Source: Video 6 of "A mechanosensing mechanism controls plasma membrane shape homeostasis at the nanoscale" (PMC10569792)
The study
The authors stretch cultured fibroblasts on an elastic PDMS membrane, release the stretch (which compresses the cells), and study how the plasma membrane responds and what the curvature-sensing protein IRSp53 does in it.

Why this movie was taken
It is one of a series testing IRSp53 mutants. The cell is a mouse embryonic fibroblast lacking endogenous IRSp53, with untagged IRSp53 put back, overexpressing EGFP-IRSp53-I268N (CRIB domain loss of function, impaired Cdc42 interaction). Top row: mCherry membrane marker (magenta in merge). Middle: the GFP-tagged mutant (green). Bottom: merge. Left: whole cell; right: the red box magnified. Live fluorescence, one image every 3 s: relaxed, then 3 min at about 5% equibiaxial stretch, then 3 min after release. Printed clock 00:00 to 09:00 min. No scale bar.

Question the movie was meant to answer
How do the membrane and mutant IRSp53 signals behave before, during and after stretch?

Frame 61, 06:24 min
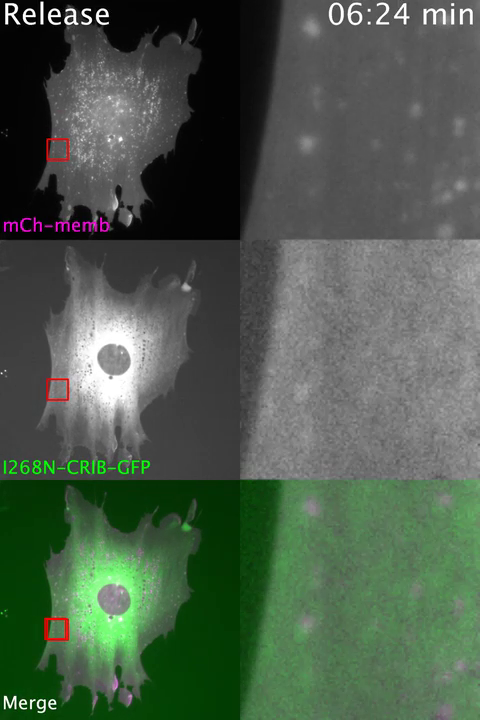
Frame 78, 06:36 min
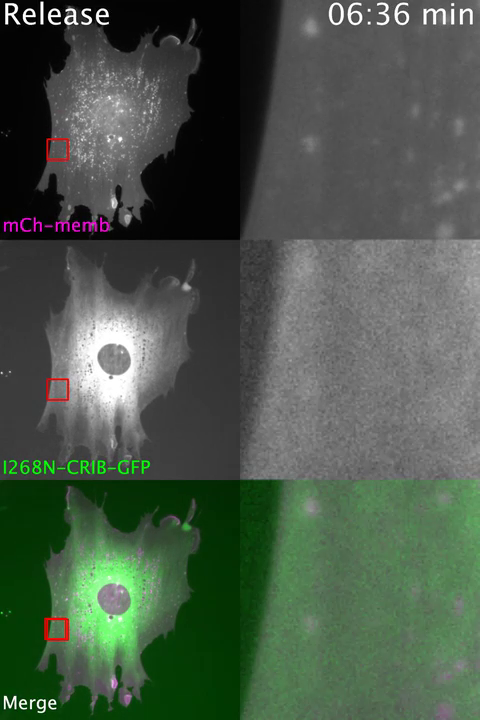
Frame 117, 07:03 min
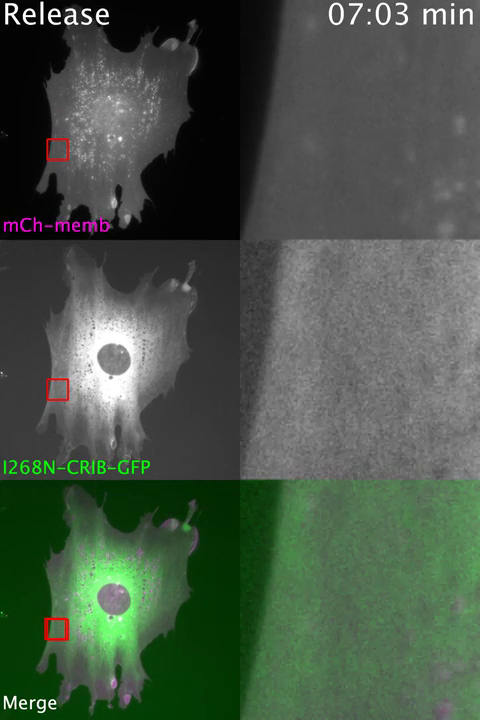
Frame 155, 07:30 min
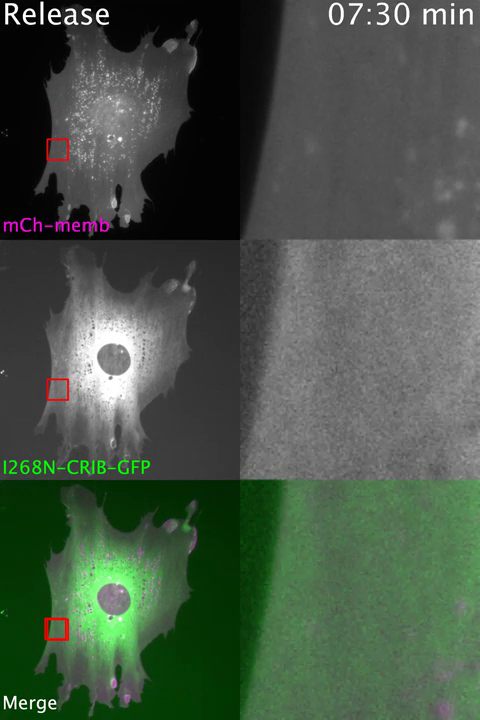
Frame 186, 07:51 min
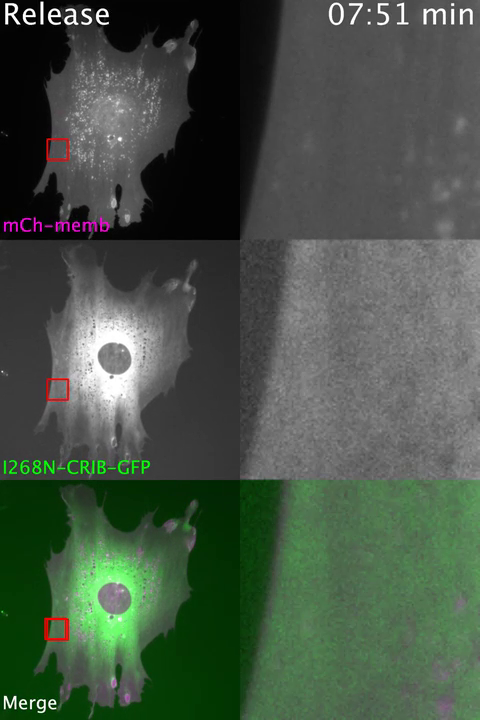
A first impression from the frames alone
Edges at opposite ends of the cell begin folding within seconds of each other after release and outlast the buds. Seen: from about 06:18 lobes at both ends gain bright membrane rims, then fold into compact bodies or cup-like patches that persist to the end, while the buds clear in about a minute. No such folding is seen during rest or stretch. Inference: a fall in tension may act as a cell-wide signal for ruffling or macropinocytosis, giving a second, slower route for surplus membrane. The near-synchrony at distant sites suggests a global cue rather than chance local ruffles, but this is one cell without an unstretched time control.

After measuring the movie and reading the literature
Cell edges push out, then fold, after release
In three of six stretched-and-released cells, free lobes on the border gained bright membrane folds that appeared after release and outlasted the small surface buds, probably ordinary edge ruffling resuming after stretch had ironed it flat, but the close timing at opposite ends was seen in only one cell.

What is missing comes first: no unstretched cell was filmed for the same time, so nothing here proves that release causes the folding.

A spread fibroblast keeps spare membrane in ruffles at its free edges. Stretch pulls that reserve flat; release hands membrane back. The paper follows the small surface buds that result. The reader looked at the border, and the border events are real. In this cell five of five free-edge sites brighten, at 18, 18, 21, 24 and 33 s, and stay bright to the end, while bud signal falls from 52,354 to 1,690 within 63 s. Two concave control edges show no onset.

At the top and right lobes the sheet first pushes outward, then folds and shrinks (324 to 382 to 274 pixels; 246 to 319 to 156). Integrated membrane rises only about 15% after brightening starts. This looks like a newly extended sheet folding on itself, not a large membrane store. The tip and one foot lobe show little or no lasting extension, so the order is not universal even here.

Two of the reader's points fail. A bright rimmed fold sits at the tip at rest and fades in stretch, and one foot lobe is bright in the first release images. Only three distinct images each cover rest and stretch.

Folding appears in three of six cells. Video 5 is clearest: ruffled at rest, smooth in stretch, refolding at four of five sites, with one bulge growing 342 to 437 pixels before folding. Video 7 folds late. Video 13 is very weak, and Videos 4 and 14 show none. The near-synchrony does not repeat: onsets are 33-126 s in Video 5 and 60 and 138 s in Video 7. That narrows the cell-wide claim to one cell.

The best reading is ordinary ruffling, ironed out by stretch and resuming afterwards. Spontaneous ruffling remains a serious rival. Falling tension as the cue is plausible from neutrophil work but untested. Arp2/3 dependence is also untested, because the one CK-666 cell had no folds at rest either. Engulfment is untested, though myotubes make macropinosomes after stretch and relaxation.

The nearest paper opened reports ruffles flattening in stretch, edge accumulation after slow de-stretch, and suggests lamellipodial recovery. What remains new is the delayed extend-then-fold sequence after abrupt release. The source text searched and six figures viewed do not score edges.

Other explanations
1. Spontaneous ruffling whose timing is unrelated to release, about 17%. For: ruffles at rest (Video 5; tip in Video 6), scattered onsets in Videos 5 and 7, no unstretched control. Against: five sites start within 15 s of each other in Video 6; ruffles in Video 5 vanish in stretch and return.
2. Passive build-up of surplus membrane at the edge, about 7%. For: slow de-stretch is reported to leave membrane at the edge; foot lobe 1 is bright at once. Against: the other four sites are plain at release and brighten only after 18-33 s.
3. Macropinocytosis as a second membrane sink, about 5% as the main event. For: cup-like patches. Against or untested: no inward-moving vesicle seen, no dextran, little net gain of membrane signal.
4. Imaging artefact, under 1%: concave edges in the same frames show no onset.

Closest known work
NEAREST: PMC4490354 (passages read). Same: ruffles flatten in stretch; release makes reservoirs; gradual de-stretch gives membrane accumulations at the edge; lamellipodium pushing is suggested as recovery. Left as new: delayed extend-then-fold at free lobes after abrupt release, in 3 of 6 cells.
PMC6518962 (passages read): 2 min stretch plus 2 min relaxation gives dextran-loaded, PA-rich macropinosomes in C2C12 myotubes, linked to PLD. Similar stimulus and time scale; different cell, fixed or endpoint images in the passages read, engulfment tested.
PMC4900667 (passages read): neutrophil membrane tension is a long-range inhibitor of protrusion; it cites earlier work that lowering tension activates actin assembly uniformly. Different cell and stimulus.
PMC11507850 (passages read): ruffle review; load unfolds ruffles; nothing on release in those passages.
A paper recalled from memory (acute tension decrease induces macropinocytosis via PLD2) was searched for and not retrieved: a lead only.

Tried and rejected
A check failed (missing module), rerun as a check. A check's distant reference was replaced by local references. The edge-band detector reads 0 for Video 6 at rest, in stretch and to 18 s, then up to 3.3% at frame 89, but misses the feet, counts debris beside the Video 5 cell (so its 4.2 / 2.1 / 1.2-1.7 / 4.0% series is inflated) and a text fragment in Video 7; Video 7 rest frames saturate at 4-5% of the band, so its rest values are unsafe. In a check the Video 7 left control crossed threshold at 24 s (max 1.47, back to 1.13 at the end): a false positive, probably a bud at the edge, so small ratio rises alone are not counted as folds. Whether Video 6's two constructs (caption and label) matter cannot be settled. GFP-to-mCherry ratios used shifting pixels and support no claim.

